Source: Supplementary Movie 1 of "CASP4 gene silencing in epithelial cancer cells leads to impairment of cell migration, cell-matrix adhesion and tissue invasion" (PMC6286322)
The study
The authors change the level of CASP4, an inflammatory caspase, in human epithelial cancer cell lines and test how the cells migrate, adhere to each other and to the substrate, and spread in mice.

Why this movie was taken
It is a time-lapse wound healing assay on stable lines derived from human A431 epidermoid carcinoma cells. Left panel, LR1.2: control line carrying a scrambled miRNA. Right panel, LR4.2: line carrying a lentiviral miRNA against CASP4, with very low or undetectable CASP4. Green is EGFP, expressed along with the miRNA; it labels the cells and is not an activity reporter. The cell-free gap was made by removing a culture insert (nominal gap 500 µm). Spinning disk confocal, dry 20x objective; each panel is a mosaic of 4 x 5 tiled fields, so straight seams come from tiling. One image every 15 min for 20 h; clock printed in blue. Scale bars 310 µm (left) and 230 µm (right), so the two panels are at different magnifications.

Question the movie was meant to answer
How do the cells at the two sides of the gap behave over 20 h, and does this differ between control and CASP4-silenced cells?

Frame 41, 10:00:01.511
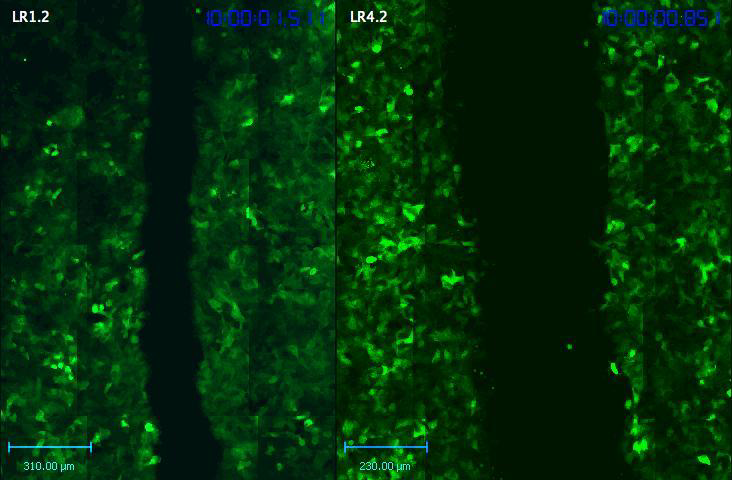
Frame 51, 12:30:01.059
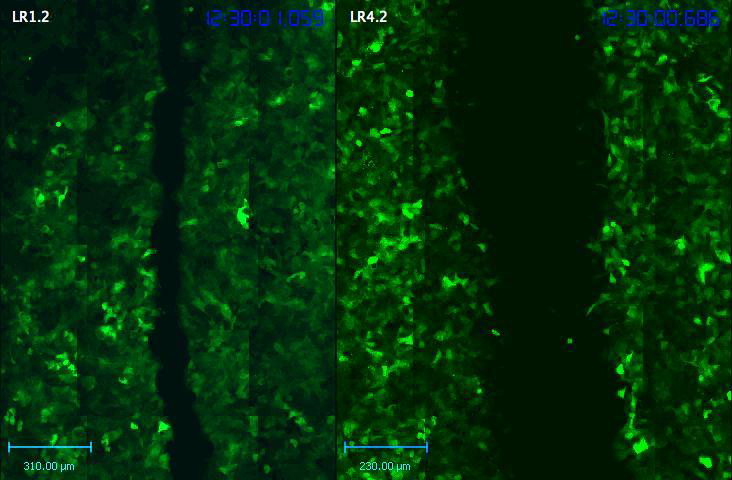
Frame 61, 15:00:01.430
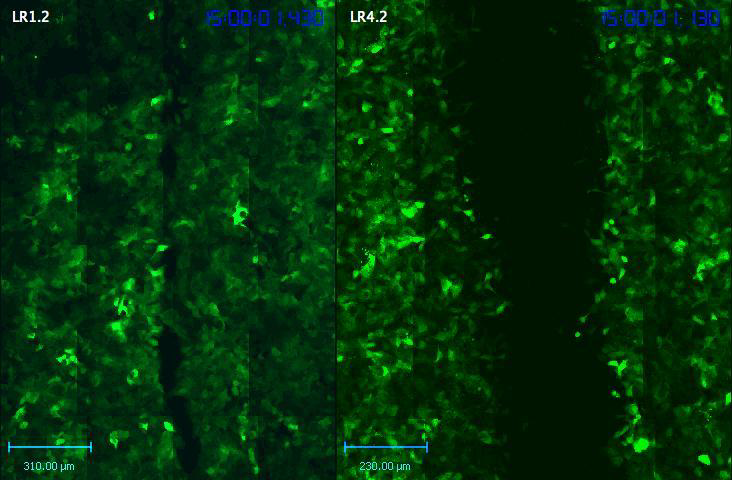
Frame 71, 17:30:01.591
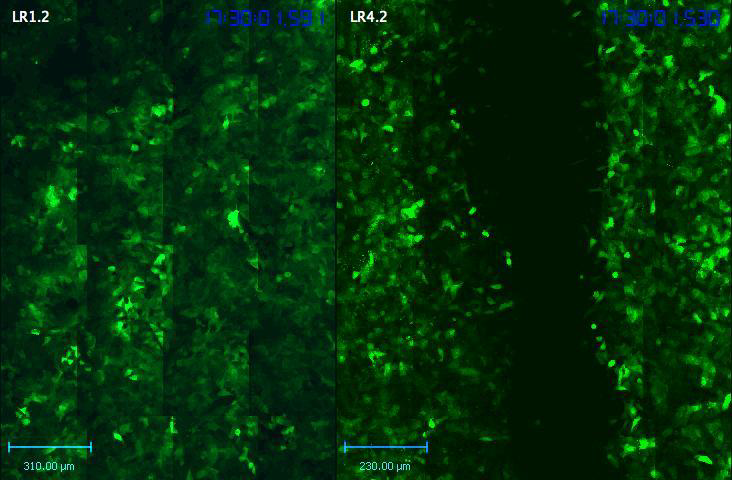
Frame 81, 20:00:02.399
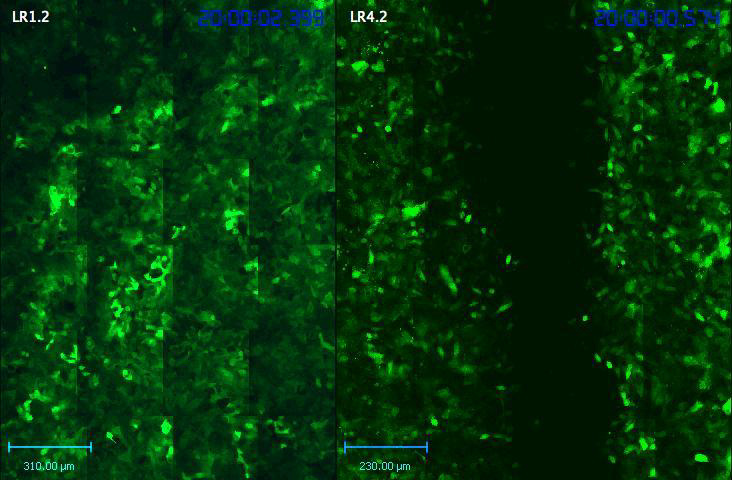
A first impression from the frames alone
Border cells separate from a nearly stationary sheet, so the silenced margin frays instead of advancing as a layer. Frames: from about 8 h, spindle-shaped or rounded bright cells protrude from the silenced margin. By 15-20 h they stand apart with dark space between them, while bright cells behind them hold position. In the same period bright control followers move with their edge across the whole visible depth. Established: collective advance needs junctions that transmit pull from border cells to followers. Inference: silenced cells keep protrusion but lose front-to-rear coupling, or front cells partly detach. This is a different failure from simply slow crawling. Limits: dim neighbours may fill the apparent gaps, and this is one line against one line.

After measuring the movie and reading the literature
Caspase-4-silenced sheets move only at their rim
In this one movie, control cancer cells advance into the gap as a deep sheet, whereas the caspase-4-silenced line creeps forward mainly in its first 100 µm or so and its rim turns patchy, with dim cells still moving along between the bright ones.

A wound opens free space at the rim of an epithelial sheet; rim cells crawl and rows behind follow. The first reader saw the CASP4-silenced rim fray while the sheet behind stayed put, and inferred that the border loses its pull on followers. Cause cannot be tested here: grip, EGFR signalling, junctions and density are not imaged, and one silenced clone is compared with one control clone.

The nearly stationary interior is real. Cells 160-260 µm behind the margin move at less than half of edge speed in 17 of 20 silenced bands at 0-8 h and 15 of 20 at 8-13 h, against 0 and 2 of 20 in control. Exceptions are mostly where motion is small, and the upper left at 8-13 h. Single bright-cell tracks agree, tile seams do not explain it, and an imposed shift was recovered. Control is deep-moving from its first hour; it too develops a mild gradient later. In ten control blocks with edges as slow as silenced ones, only one has a lagging interior, against 69 of 89.

The fraying is only partly what it seems. The lower left outer 60 µm goes from 2% to 32% empty; control is about 1% while moving. But the codec blanks 16-pixel blocks and cuts the dim front straight at x=512. Only 7 of 180 bright-blob detections lie in clear background, and dim windows at the rim advance as fast as bright ones, although these windows average over neighbours. One cell clearly detaches, on the opposite margin, and later meets the rim. Thus detachment is occasional, and the rim itself advances about 125 µm.

So silencing is associated here with shallow movement, not just slow movement. The profile is graded and precedes fraying, so rim cells breaking free did not start it. The paper shows more sealed leading-edge junctions and more, longer focal adhesions with slow detachment in this line; EGF restores closure in LR3.2. Stronger grip or weaker recruitment is therefore my inference. Lower track alignment and slow junction rebuilding keep junction weakness possible. PKN2 loss, which weakens junctions, evens out speed with depth, the opposite of this.

The source reports slow closure, and I found no depth profile or frayed rim in it. Velocity falling with depth is known. What is new is one case, in one movie.

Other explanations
1. First reader: junctions stop transmitting pull and border cells part. For: shallow profile; track alignment at 0-90 µm 0.40-0.44 vs control 0.95 after 6 h; neighbour separation grows about 2.5-2.9 µm/h at the late silenced rim (control rim also 2.55 at 6-10 h); slow junction rebuilding after calcium loss in LR4.2. Against: dim rim windows keep pace with bright; 7 of 180 detections isolated; siRNA leading edge has about 70 vs 35% sealed junctions; LR4.2 resting junctions intact; rim cells at 60-110 µm also move. Alignment drops simply when slow drift mixes with random motion; mean-removed correlation was near 0 silenced and 0.1-0.3 control, too few control pairs. About 20% as main cause of the shallow profile; not excluded for a few cells.
2. Codec blanking plus uneven EGFP. About 55% as main cause of the dark separation seen on the left margin; under 5% for the stationary interior, which survives seam exclusion and single-blob tracking.
3. Density, jamming or clone difference unrelated to CASP4. Untestable here. About 25%.
4. Drift: margins move oppositely and the interior is still; under 2%.
5. Bright round cells are dividing or dying: not excluded for single cells. The detached cell jumped about 70 µm within an hour, far faster than the rim, so it may be a loosened rather than crawling cell.

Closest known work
NEAREST, opened at passages: PMC12884785, PIV by distance from an insert wound in MCF10A; parental cells mobilise up to ~500 µm deep; PKN2 loss weakens junctions, lowers correlation length and makes speed MORE even from front to back. Same measurement; opposite profile change, which argues against simple junction loss here.
PMC2910720 (passages): p120-catenin loss sends DU145 cells into the wound individually, faster, with contacts lost. Same look of a broken front; here slow, contacts reported intact.
PMC8548211 (passages): EGFR-ligand loss in MDCK suppresses leader-to-follower ERK waves and slows rim cells. Same candidate mechanism; no CASP4.
PMC5990758 and PMC4109844 (passages): velocity falls with distance from a moving front and mobilisation spreads backward. Same class of profile.
PMC11161495 (passages): CASP4 loss slows lung cancer wound closure, EPHA2/PTGS2 rescue; closure only in passages read.
PMC4685268 not opened (abstract): caspase-11 and cofilin.
LEFT AS NEW: only the depth profile in a CASP4-silenced line, from one movie; not returned by checks.

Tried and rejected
Threshold margin positions: fail when the rim is patchy and in dim upper control; not used. Edge positions modulo 16: excess at 0 in both panels, so not specific to silenced cells. Fluctuation correlation and pair separation: do not separate the lines. First automatic track of the detached cell followed a wrong cell; redone in a check. A break at 8 h: not found, gradient is earlier. Tile seams pinning the interior: rejected. Dim cells left behind by bright ones: rejected at window scale of about 80 µm, which averages over neighbours, so single-cell gaps are not excluded. Slow edge as sole cause: disfavoured, 10 control blocks only.

